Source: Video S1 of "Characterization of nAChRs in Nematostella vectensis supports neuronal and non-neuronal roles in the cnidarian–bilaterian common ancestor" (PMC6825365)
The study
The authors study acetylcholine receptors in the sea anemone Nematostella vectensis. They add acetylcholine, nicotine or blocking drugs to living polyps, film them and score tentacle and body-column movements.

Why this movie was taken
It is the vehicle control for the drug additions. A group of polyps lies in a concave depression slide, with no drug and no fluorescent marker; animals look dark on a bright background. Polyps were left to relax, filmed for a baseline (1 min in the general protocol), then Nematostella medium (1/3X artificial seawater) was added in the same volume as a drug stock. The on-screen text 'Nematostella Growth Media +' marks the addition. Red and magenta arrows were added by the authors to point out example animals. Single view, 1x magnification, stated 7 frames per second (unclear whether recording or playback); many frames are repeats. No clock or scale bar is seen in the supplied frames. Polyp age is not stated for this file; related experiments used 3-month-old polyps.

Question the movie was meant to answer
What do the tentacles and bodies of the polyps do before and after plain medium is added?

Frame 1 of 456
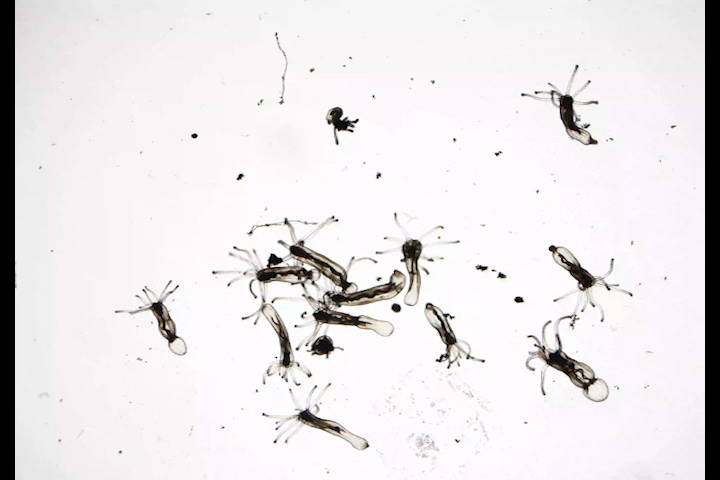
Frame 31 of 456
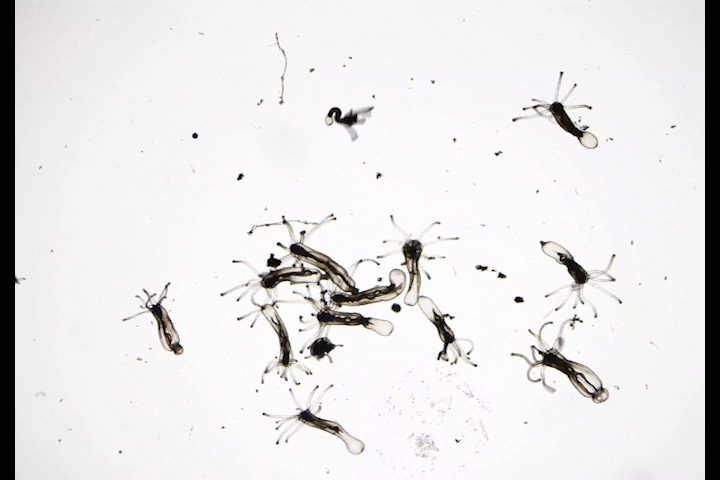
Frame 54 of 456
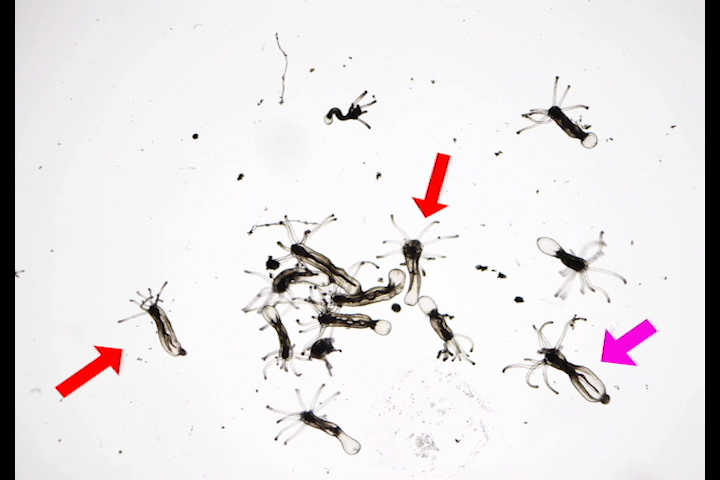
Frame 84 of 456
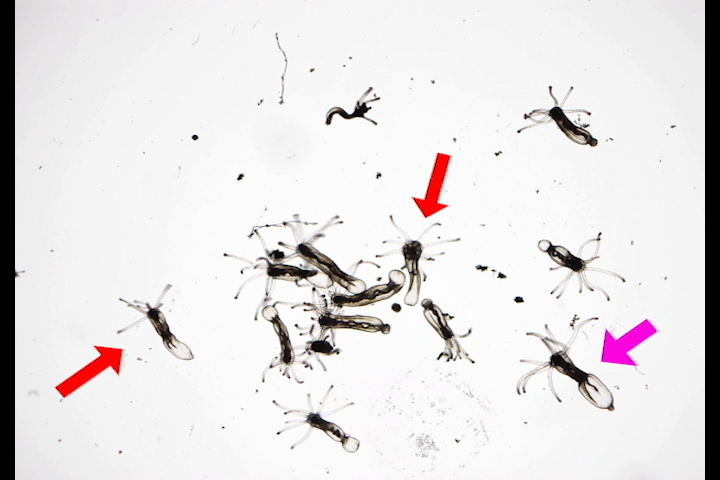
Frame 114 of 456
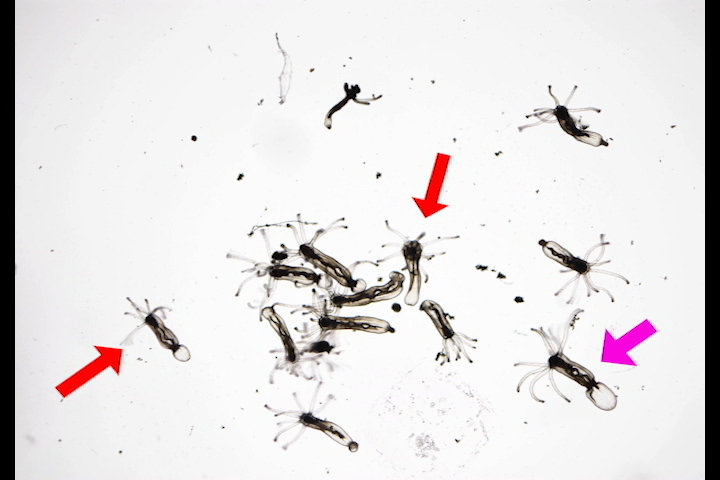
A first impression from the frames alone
Cycling polyps seem to creep physa-first across the slide, while weakly cycling ones stay put. Seen: comparing first and last frames by eye, the most distant, lone far-side and magenta-arrowed polyps each end up displaced toward their own aboral side, roughly a quarter to over half a column length. The isolated red-arrowed polyp moves and pivots from steep to nearly horizontal. These directions differ (two move outward, one the opposite way), and debris shifts much less, so a common flow or stage drift is a poor explanation. The unmarked lower polyp, which stopped cycling for a long stretch, and the central red-arrowed polyp, which shows no clear wave, barely move. The notes treat peristalsis as internal water movement and do not mention travel. Established: this species burrows physa-first in soft sediment. Inference: the balloon-and-neck cycle may be the burrowing or crawling programme running on bare glass, with the swollen physa as a weak anchor. If so, plain-medium controls contain locomotion as well as twitching.

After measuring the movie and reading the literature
Sea anemones inch along tail-first with squeezing waves
In two movies, seven of nine young sea anemones that could be tracked on bare glass shifted bulb-end first by about a third to nine-tenths of a body length, and the bulb tip moved forward as each squeezing wave reached it.

Nematostella polyps pass rings of constriction down the column toward the swollen aboral bulb, the physa. The source paper counts animals with such waves. The first reader suggested that waving animals also travel, physa first.

What cannot be tested comes first. There is no flow control, no change of substrate, and no measure of grip, so cause and mechanism stay open. Nor do waves guarantee travel.

What is seen: in the control movie, 61 distinct images, four of five scored polyps moved toward their own physa by 0.33 to 0.55 body lengths; the fifth moved 0.07. In the acetylcholine movie three of four did so, by 0.93, 0.80 and 0.28; the fourth, which waves repeatedly, moved -0.05. That is seven of nine, all chosen for isolation, and none travelled mouth-first. Well-tracked fixed debris moved about half a pixel, although no such spot survived beside two of the control polyps. One polyp slides past a debris clump, from its mid-column to its crown. Several tips advance before the addition and long after it, in different directions. The addition does contribute, mainly in two acetylcholine polyps, and three control polyps also pivot.

Kymographs show the constriction running to the aboral tip, and the tip stepping forward as it arrives. In each of seven travellers tip speed peaks with the band 2 to 8 pixels from the tip (pooled r 0.67, p 0.0002). An earlier window that left out the tip showed nothing or the reverse, and one polyp's early tip values were filled in by hand. Both non-travellers have the same timing, so it reveals hydraulic extension of the tip and does not prove propulsion. Advance of the oral end is not tied to the wave (p 0.84).

The other movies do not supply a clean negative. Seven hand-picked lidocaine polyps stayed put, but others in one of those movies were displaced, their dark bodies could hide waves, and Figure 4 shows pinched physas under lidocaine. Mecamylamine polyps are also displaced, without a physa-led pattern.

The paper reports the waves, not the travel, in the text read and in Figures 1, 3, 4 and S4. The nearest paper opened tracked locomotion and noted that peristalsis often gives little net advance. Physa-first burrowing is long-established knowledge. This is therefore a measured instance of an expected behaviour, most likely (about 75%) wave-driven crawling, with anchoring and a burrowing programme inferred only. It warns that plain-medium controls contain travel as well as twitching.

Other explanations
Stage drift (<1%): well-tracked fixed debris moves about 0.6 px or less.

Flow or pipetting (about 10% as main cause): contributes at the addition (B crown, C tip, loose debris). Against: tip steps in baseline in P2, P3, P4, A and B, late steps, and different directions. In favour: in the lidocaine-acetylcholine and mecamylamine movies several polyps are displaced or rotated with no physa-led pattern seen, so bodies on this glass can be moved by other causes.

Slope of the depression (about 3%): P2 and P4 move toward the slide middle, P1 and P3 away. Well geometry unknown.

Elongation or pivot only (about 7%): both ends shift the same way in P1, P2, A and B and P1 passes fixed debris. Pivoting is real in P1, P2, P4.

Ciliary gliding or tentacle pushing (about 5%): not excluded, above all for the oral advance, which is not wave-locked.

'Cycling equals travel' (rejected): D and P5.

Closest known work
Nearest, PMC4476465 (opened, passages): video tracking of Nematostella locomotor activity. Same: peristaltic movement along the body axis in tracked polyps, and distance moved. It says peristalsis and bending often gave little or no net advancement, which fits D and P5 here. Differs: passages read give no direction relative to the body axis and no step per wave. What is left as new is the physa-first direction and wave-by-wave tip record in 7 of 9 polyps.

PMC3467289 (opened, passages): circadian locomotion in mm, with elongation and constriction; no physa-first gait in passages read.

PMC10264993 (opened, passages): naturally burrowing species; physal pinching in fission; no crawling in passages read.

PMC4088927 (opened): muscle anatomy; only reference-list hits.

PMC13089338 (abstract only): muscular hydraulics and an aboral valve.

From memory, not opened: classic accounts of burrowing anemones digging physa-first by peristalsis. They make the behaviour expected.

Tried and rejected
First segmentation let tentacles contaminate the oral end; replaced by dark-core and kymograph tracking. First phase window: null or negative in nearly all polyps; replaced by an offset scan. Oral-end phase lock: not found. A constant step size: dropped, since B is uneven.

Lidocaine as a clean negative control: dropped. I hand-picked 7 still polyps. Tip shifts were 0 to -5 px, with the -5 around the addition. The overlay shows several other polyps in the lidocaine-acetylcholine movie displaced or rotated. Bodies there are almost uniformly dark, so the darkness kymograph could miss waves, and Fig 4H-I shows pinched physas.

Mecamylamine: several polyps displaced or rotated, by overlay only. Nicotine: polyps contract, travel not scored. No speed is given because there is no scale or clock.

